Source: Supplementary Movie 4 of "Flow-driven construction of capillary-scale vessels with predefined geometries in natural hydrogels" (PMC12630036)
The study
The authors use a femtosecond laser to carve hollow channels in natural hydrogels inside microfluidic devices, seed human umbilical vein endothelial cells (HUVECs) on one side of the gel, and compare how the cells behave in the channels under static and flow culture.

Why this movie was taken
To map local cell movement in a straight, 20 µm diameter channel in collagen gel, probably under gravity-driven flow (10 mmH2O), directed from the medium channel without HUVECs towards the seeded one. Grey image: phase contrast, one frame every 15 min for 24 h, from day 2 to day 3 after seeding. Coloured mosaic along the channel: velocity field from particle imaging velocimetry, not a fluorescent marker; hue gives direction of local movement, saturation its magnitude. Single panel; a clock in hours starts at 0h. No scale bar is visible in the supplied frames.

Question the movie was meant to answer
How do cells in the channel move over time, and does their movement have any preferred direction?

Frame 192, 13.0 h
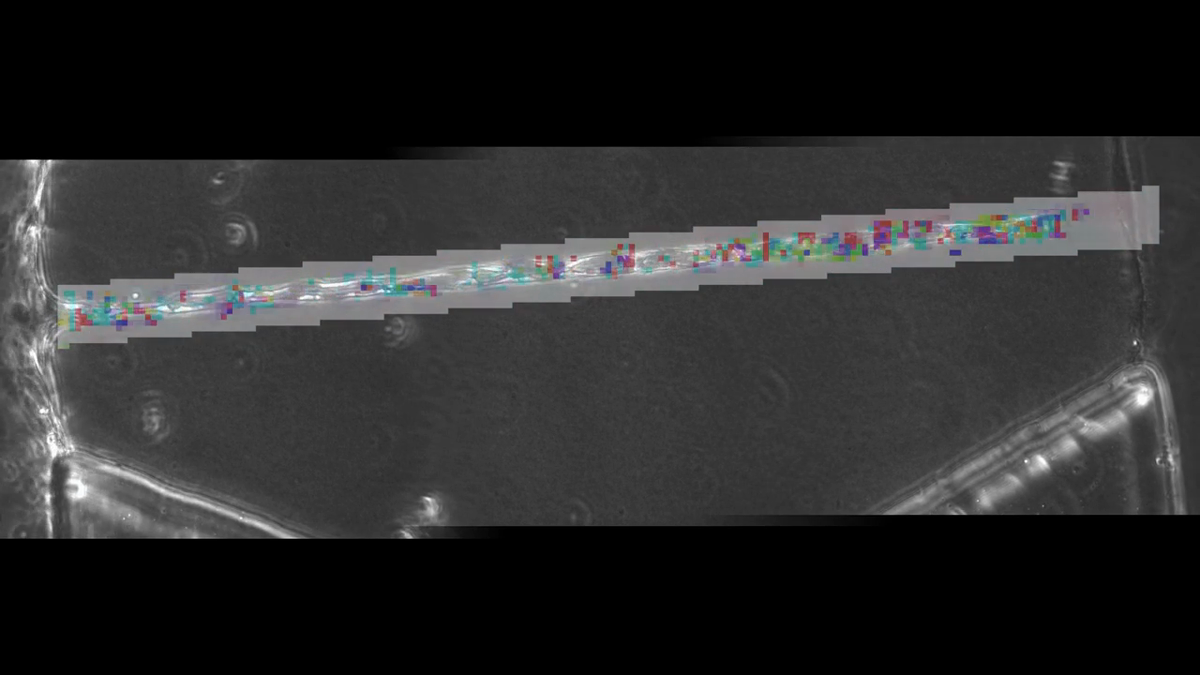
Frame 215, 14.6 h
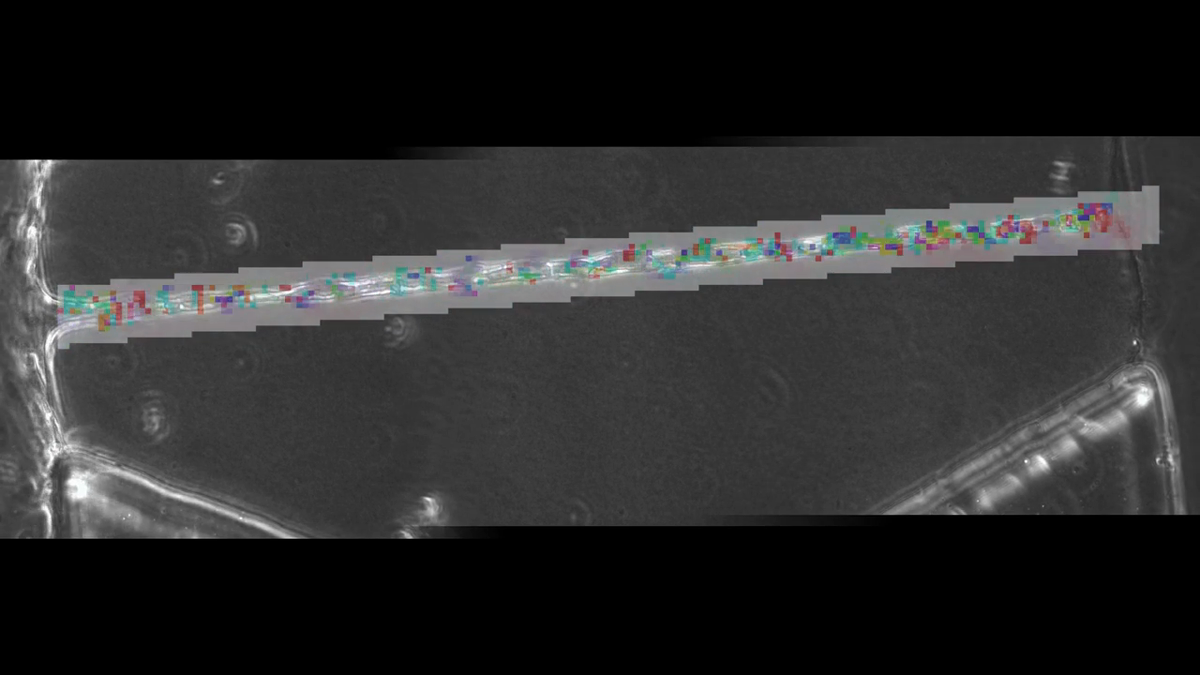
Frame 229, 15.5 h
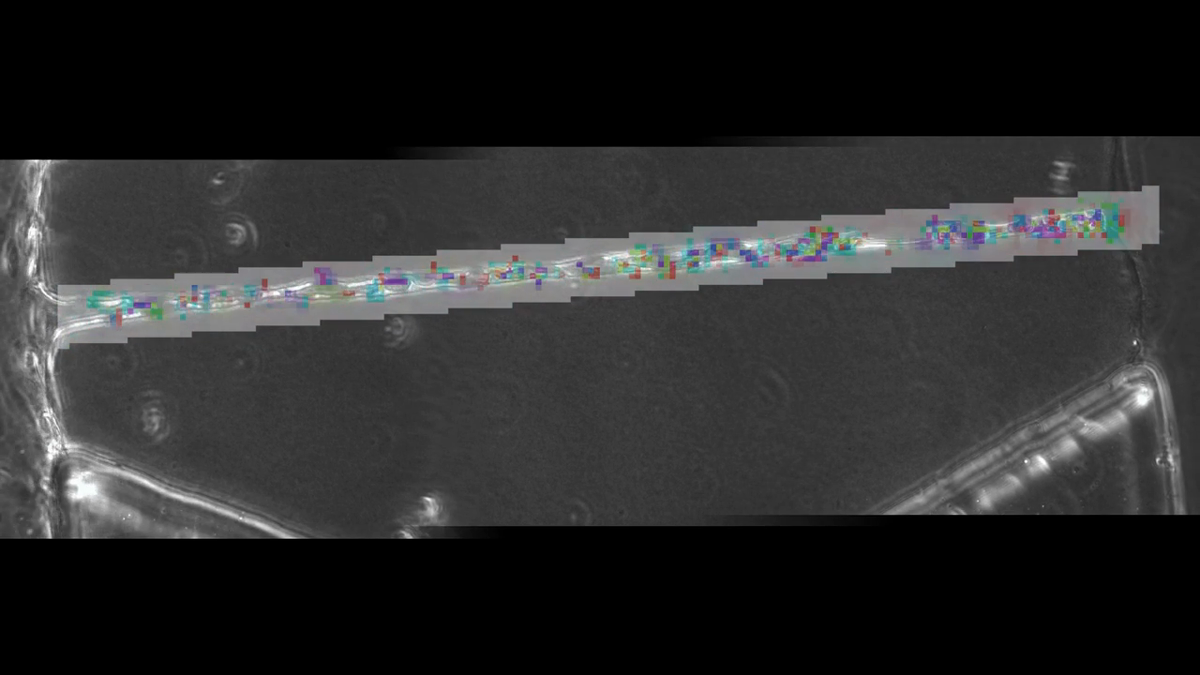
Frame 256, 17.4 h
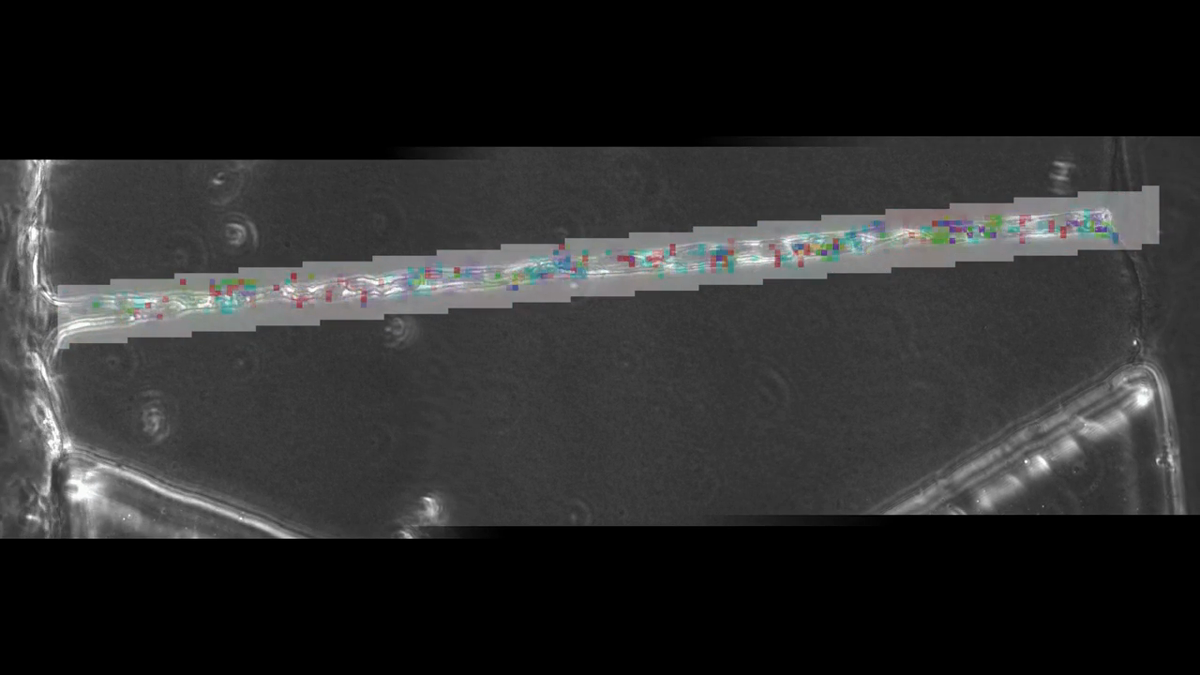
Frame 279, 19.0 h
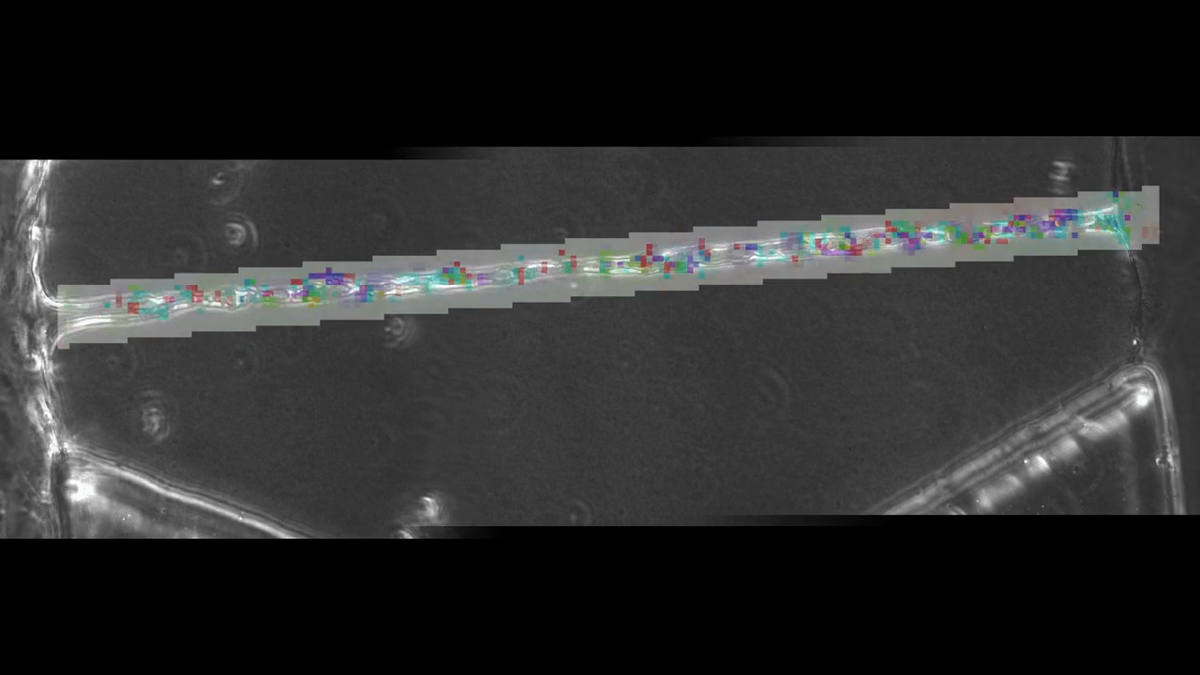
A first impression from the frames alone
The leader bends the exit rim inward during a pause of several hours, and the rim relaxes as the cell spreads. A thin process touches the exit at about 13.6 h. The gel edge then bows toward the tunnel, most strongly at about 16-18 h, including beside the exit. It begins to relax as the tip flares at about 19.0 h. The deformation is visible in phase contrast, so it does not depend on the velocity map. A soft free edge may yield to contraction, so the cell moves its anchorage instead of itself. The pause would then be a mechanical checkpoint at a compliant boundary. The link between bending and pausing is inference.

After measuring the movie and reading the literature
Leading vessel cells pull the tunnel exit inward
In two of two separate recordings, the soft far edge of a tunnel cut in collagen gel bent inward as the leading blood-vessel cell arrived; in the one where it could be followed, it moved about 8 micrometres over about four hours and then partly sprang back.

Limits first. Nothing was perturbed, so neither the cause of the bending nor its role in the stall can be tested with these files, and there are two independent recordings, one exit each. Bowing is seen in 2 of 2; a stall of hours in 1 of 2; recovery in 1 of 1 where it could be followed.

A column of endothelial cells crawls along a tunnel cut in collagen that ends at a free gel edge. The first reader saw that edge bow inward while the leader paused. I measured it in the copy without the velocity map (mmc11, the same recording).

The bowing is real. The front moves at 25 px/h until about 13 h, then at 3.4 px/h for almost four hours. Over that time the edge beside the exit moves inward to -15.5 px, about 8 um, at 17 h, and the shift falls to about 1 px far from the exit. Landmarks changed by no more than about 0.3 px over those hours. Recovery starts at 17.25-17.75 h, as the first process rounds the lower lip, earlier than the 19 h reported, and is only partial.

The static recording shows the same kind of bowing, 4-5 px before the cell body arrives, with a speck beside the rim also drawn inward and an interior mark still. Imposed flow is therefore not required. Traction by the leader is the simplest account, but it is inferred. I had counted matched tip and rim steps as support; a recheck showed that the correlation depends on the window and disappears farther from the exit, so I withdraw it.

That bending causes the pause is poorly supported. The tunnel ends there, which is enough to stop the leader. Followers went on at 16-26 px/h. In the static movie, by eye, the cell rounded a bowed rim within one or two timepoints of reaching it, although the rim had been bowed for about two hours and an unseen thin process may have held it; automatic timing there failed. What survives is descriptive: in one flow recording the anchorage moved toward the cell more than the cell moved toward the exit.

The paper's text does not mention it. Figs 4-7 were opened; Fig. 5's flow panels skip the bowed period. Supplementary captions say nothing, though the panels of Figs S6-S8 could not be viewed. The nearest known work opened is PMC9110550: tumour cells narrow laser-cut collagen tracks by contractile pulling. Endothelial sprouts pulling matrix toward their base are also known (PMC6946139). New here is only the place, the end rim of an endothelial tunnel, and its time course: an expected instance of known behaviour.

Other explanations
1. Imposed flow pressure (10 mmH2O, directed inward) on a plugged exit: about 7% as main cause. For: right direction; plugging would load the exit. Against: bowing also in the static movie (1 of 1); recovery starts while cells still fill the exit. A minor share is not excluded, since the static bow is smaller where measured.
2. Drift, focus or stitching: <1%; landmarks flat, displacement decays with distance.
3. General gel shrinkage or medium change: about 3%; bowing is local, partly reversible and timed to arrival. The small early shift could be partly this.
4. Cell body masking the edge: <2%; bare edge at y82-135 moves 1-9 px.
5. For the stall: loss of substrate and a right-angle turn, bowing as by-product, about 70%; a soft lip that slows the turn as one factor among others, about 20%; bending as the cause, about 8-10%. With one flow recording these cannot be separated.

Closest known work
Nearest: PMC9110550 (opened, passages). HT1080 tumour cells in two-photon-ablated collagen tracks, which open to the collagen-medium interface, pull the walls of wide (20 um) tracks inward by 23-50%, with forces up to 40 nN; contractility inhibitors abolish it. Same: laser-cut collagen tunnel, inward pulling by migrating cells. Differs: side walls and tumour cells; no far-exit rim in the passages read.
PMC4499882 (opened, passages): collectives pull collagen inward ahead of the front (about 50 um wide, up to 150 um away), intermittently releasing it. Differs: epithelial, embedded, no exit.
PMC6946139 (opened, passages): endothelial sprouts pull matrix 1-6 um toward their base. Same: endothelial, similar size. Differs: no channel or free edge.
PMC4763258: abstract only.
What is left as new: the place (end rim of an endothelial-lined tunnel), its time course in 1 recording, and partial recovery as the cell rounds the lip. Seven searches found no description of that; the search covers titles and abstracts only.

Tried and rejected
Tip-rim step correlation: depends on the window, not significant at y82-135, opposite in sign at one lag, and dropped as evidence. 
Static front and lower-lip activity by image difference: failed, because rim motion itself triggers it (front jumps between x=967 and 1113), so static timing rests on viewing. 
Static time base: 86 distinct images, so one step is taken as roughly 15-17 min. 
Line tracking above the exit hopped between parallel edges; tracks at y66-86 discarded after about 18 h and y92-110 after about 20 h; 2-D correlation at y68 and y84 gave false matches after 14-16 h. Static rim correlations drop to 0.3-0.6 after u78; speck lost at u80. 
Bowing before contact: a small shift exists in both movies, but unseen thin processes may already touch, so not claimed.

